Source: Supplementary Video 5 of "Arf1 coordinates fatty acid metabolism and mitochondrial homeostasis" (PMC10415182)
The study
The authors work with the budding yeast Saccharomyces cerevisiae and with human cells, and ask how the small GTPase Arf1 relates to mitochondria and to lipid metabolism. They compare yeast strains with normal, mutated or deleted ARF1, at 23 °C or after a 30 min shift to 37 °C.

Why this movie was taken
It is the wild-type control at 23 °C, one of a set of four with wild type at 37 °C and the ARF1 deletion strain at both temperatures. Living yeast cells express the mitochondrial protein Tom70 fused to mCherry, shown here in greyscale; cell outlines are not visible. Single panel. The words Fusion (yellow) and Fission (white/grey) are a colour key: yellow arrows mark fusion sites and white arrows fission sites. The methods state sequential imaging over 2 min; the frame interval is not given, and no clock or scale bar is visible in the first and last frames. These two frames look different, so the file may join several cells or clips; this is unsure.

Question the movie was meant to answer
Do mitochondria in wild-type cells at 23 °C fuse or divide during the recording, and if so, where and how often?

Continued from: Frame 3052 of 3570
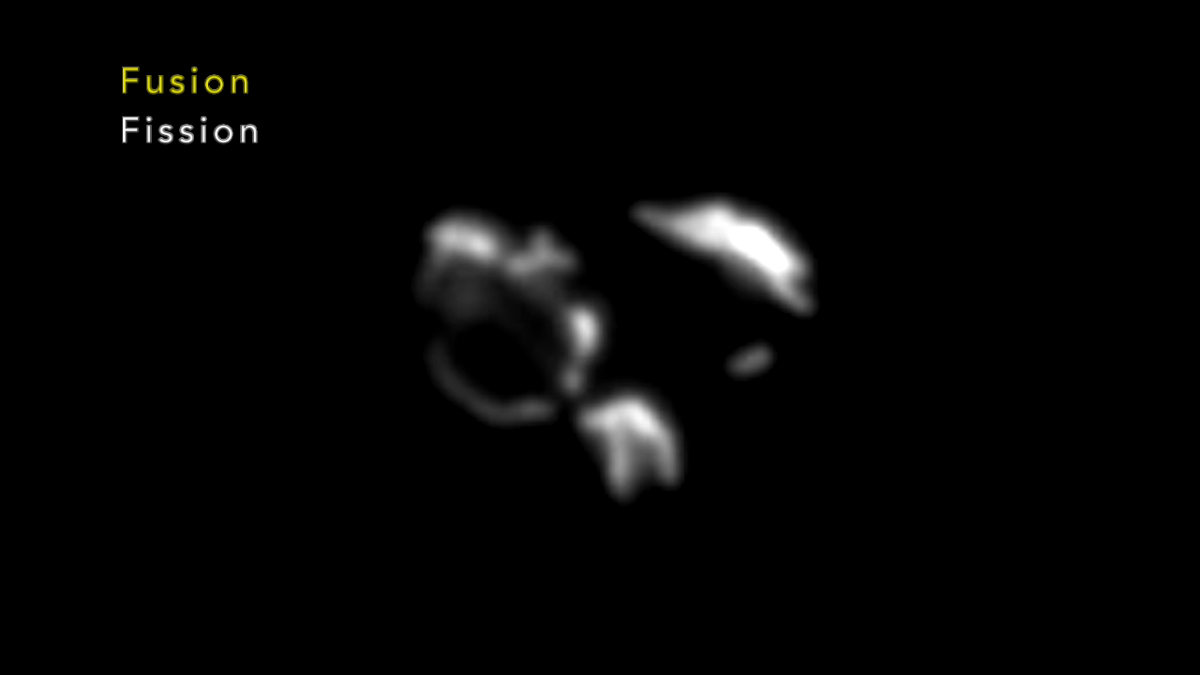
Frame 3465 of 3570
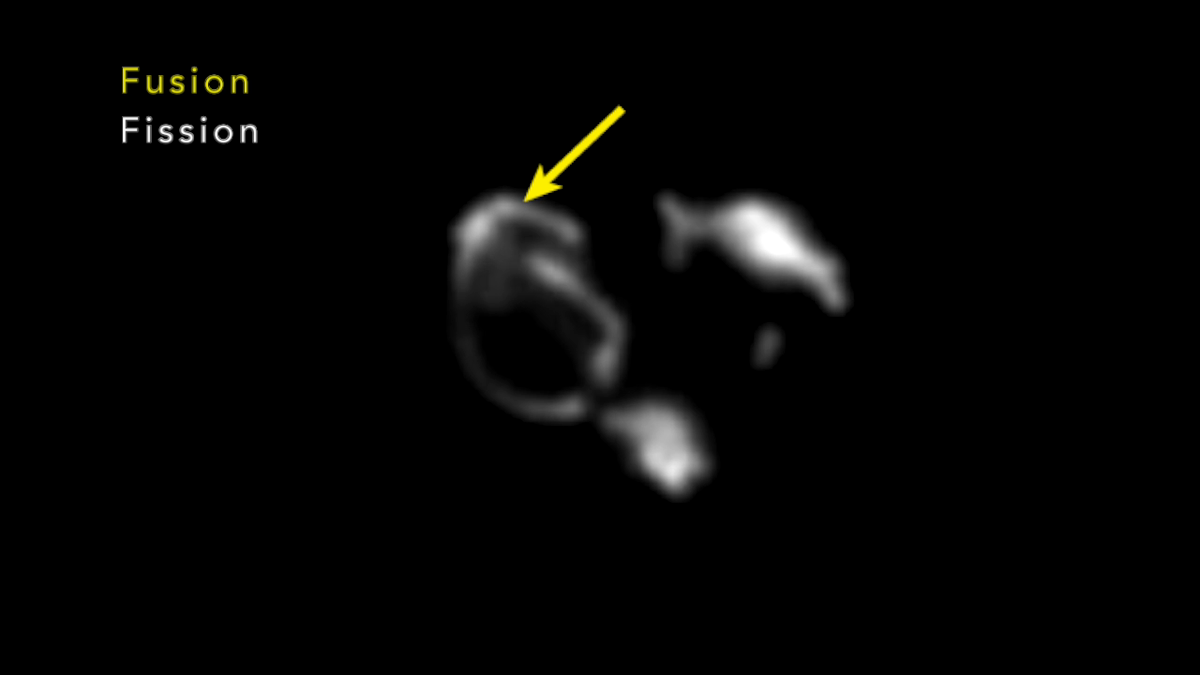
The third network rejoins its arm to the bright corner mitochondrion, and the authors score this as fusion. In the replay the arm's base first thickens into a continuous tubule, dims, parts, stays parted for about nine successive images, then is continuous again at the marked site. The authors therefore read the sequence as fission followed by re-fusion, which gives the third network two marked fusions and one fission, for totals of four and three. During the gap the bright corner swings upright, away from the arm, then tilts back until the ends meet, which fits severed ends parting and re-docking through Fzo1. A swing out of the focal plane would look similar, so this cut remains less secure than the first network's.

The cortical tubule closes its gap with the corner's extension earlier, as before. The order is thus fusion, fission, fusion, showing that a cut need not be permanent and arguing against a simple one-way sequence.

The neighbouring mitochondrion again extends a thin projection that bends and forks, probably under cytoskeletal pulling. At the three-way convergence, the inner and cortical tubules again meet briefly and part before the arm is cut, as in the first showing.

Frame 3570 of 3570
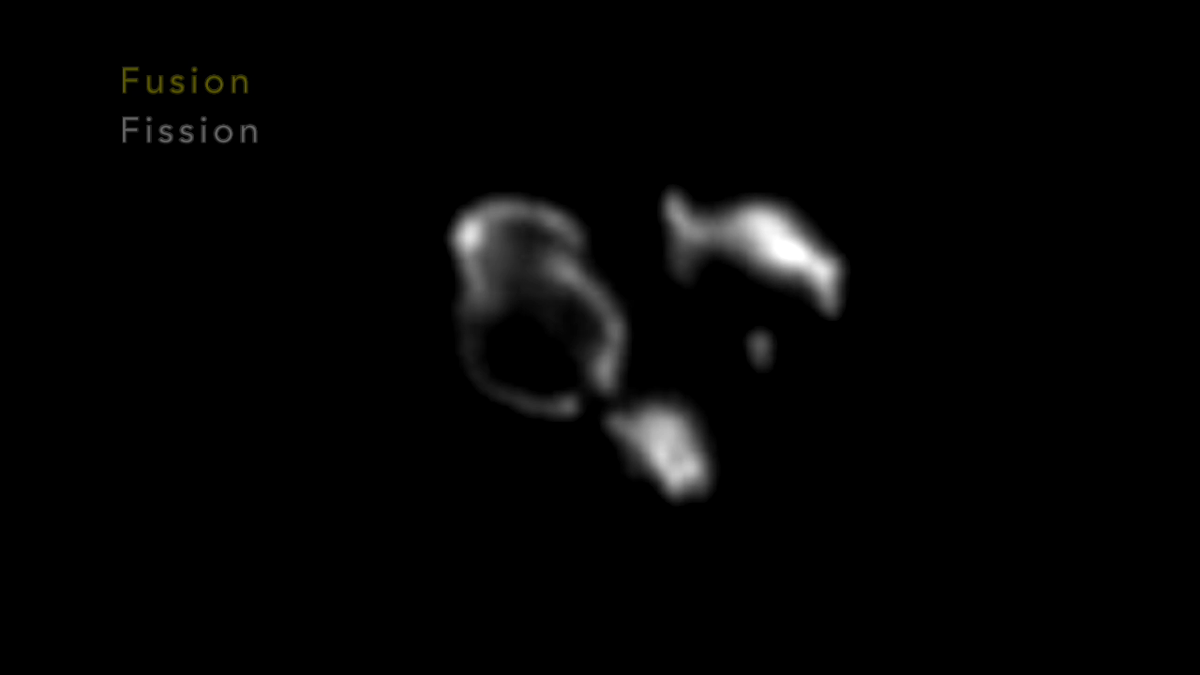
The third network keeps its rejoined arm continuous with the bright corner mitochondrion until the clip fades, so its one marked fission leaves no lasting separation. This replays the ending already seen. The corner's extension again bends inward, and the faint Tom70 signal joining it to the cortical tubule persists, slightly stronger than around the cut, so that earlier junction probably also survives. The cortical tubule's far end comes close to the inner tubule once more and draws back, and the inner tubule nears the arm's tip without resolved contact. The neighbouring mitochondrion keeps its fork, whose prongs only flex.

Across three networks, the authors mark four fusions and three fissions, replays excluded. Wild-type mitochondria at 23 °C therefore do both, at tubule ends, flanks and a narrow bridge, and stay largely tubular. That fits balanced activity of the Fzo1/Mgm1 and Dnm1 machineries, none of which is labelled. With so few, possibly selected clips, the tally gives no reliable rate.

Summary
Yeast mitochondria form a tubular network that fusion and fission continually rewire. From other work, Fzo1 and Mgm1 join outer and inner membranes, and Dnm1 cuts tubules. Tom70-mCherry shows outer-membrane shape but none of these proteins. The file joins three clips, probably different cells, each played twice. With no clock, times are frame numbers; each play holds about 61 images, which would be one every 2 s if a clip is the full 2 min recording.

In the first network (273–1302), an arching tubule is cut along its flank just as its opposite end joins a thick band and a short outer mitochondrion closes on the band's corner. The new junction holds the longer part, so the loop opens without releasing a fragment. In the second (1393–2436), a tapered tip fuses with a curved tubule long before a bridge to a compact mitochondrion breaks; a hidden link may remain. In the third (2527–3570), a cortical tubule joins a bright mitochondrion, whose other arm parts and then rejoins. The networks change connections yet stay largely tubular, as expected if fusion and fission are balanced.

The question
Yes: mitochondria in these wild-type cells both fuse and divide. Excluding replays, the authors mark four fusions and three fissions across three networks, at tubule ends, flanks and a narrow bridge. The first network's cut is clearest; its cut and fusion coincide (469–487, fusion marked in the replay). The second network's tip fuses by about 1423 and its bridge breaks near 1741. The third network's cortical tubule joins near 2605–2617; its arm parts at about 2821 and is whole again by 2899. That cut and rejoining are least secure, because a tubule leaving focus would look similar.

The movie answers "whether" clearly and "where" well, but "how often" only partly. If each clip lasts 2 min, seven marked events fall in about six minutes of observation, but the clips are few and possibly selected, and unmarked contacts show that the count depends on scoring.

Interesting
First, the first network's cut and its new junction appear within about two or three images of each other, with a third contact forming beside them (469–487). Cutting may slacken a tubule so that its other end can dock. The coincidence is clear, the cause a guess, and a focus shift could help smooth the joints; fast volumetric imaging with laser severing of tubules would test it.

Second, the third network's arm parts for about nine images and rejoins at nearly the same place (2821–2899, replayed 3343–3421). Some cuts may be quickly repaired while their ends stay near. Confidence is low to moderate; fast volumetric imaging with a matrix marker and labelled Dnm1, compared with cells after acute Fzo1 loss, would test it. Fission followed by fusion is also recorded in HeLa and mouse cells [PMC3359327].

Third, two close ends in the third network meet for about five images and part again, without being scored (2683–2725, replayed 3205–3247). This may be brief tethering or a short-lived fusion, so contact alone need not give a lasting junction. The touching and parting in the imaged plane are clear, the membrane state unknown; labelled Fzo1 and a photoactivated matrix marker would tell contact from content mixing.

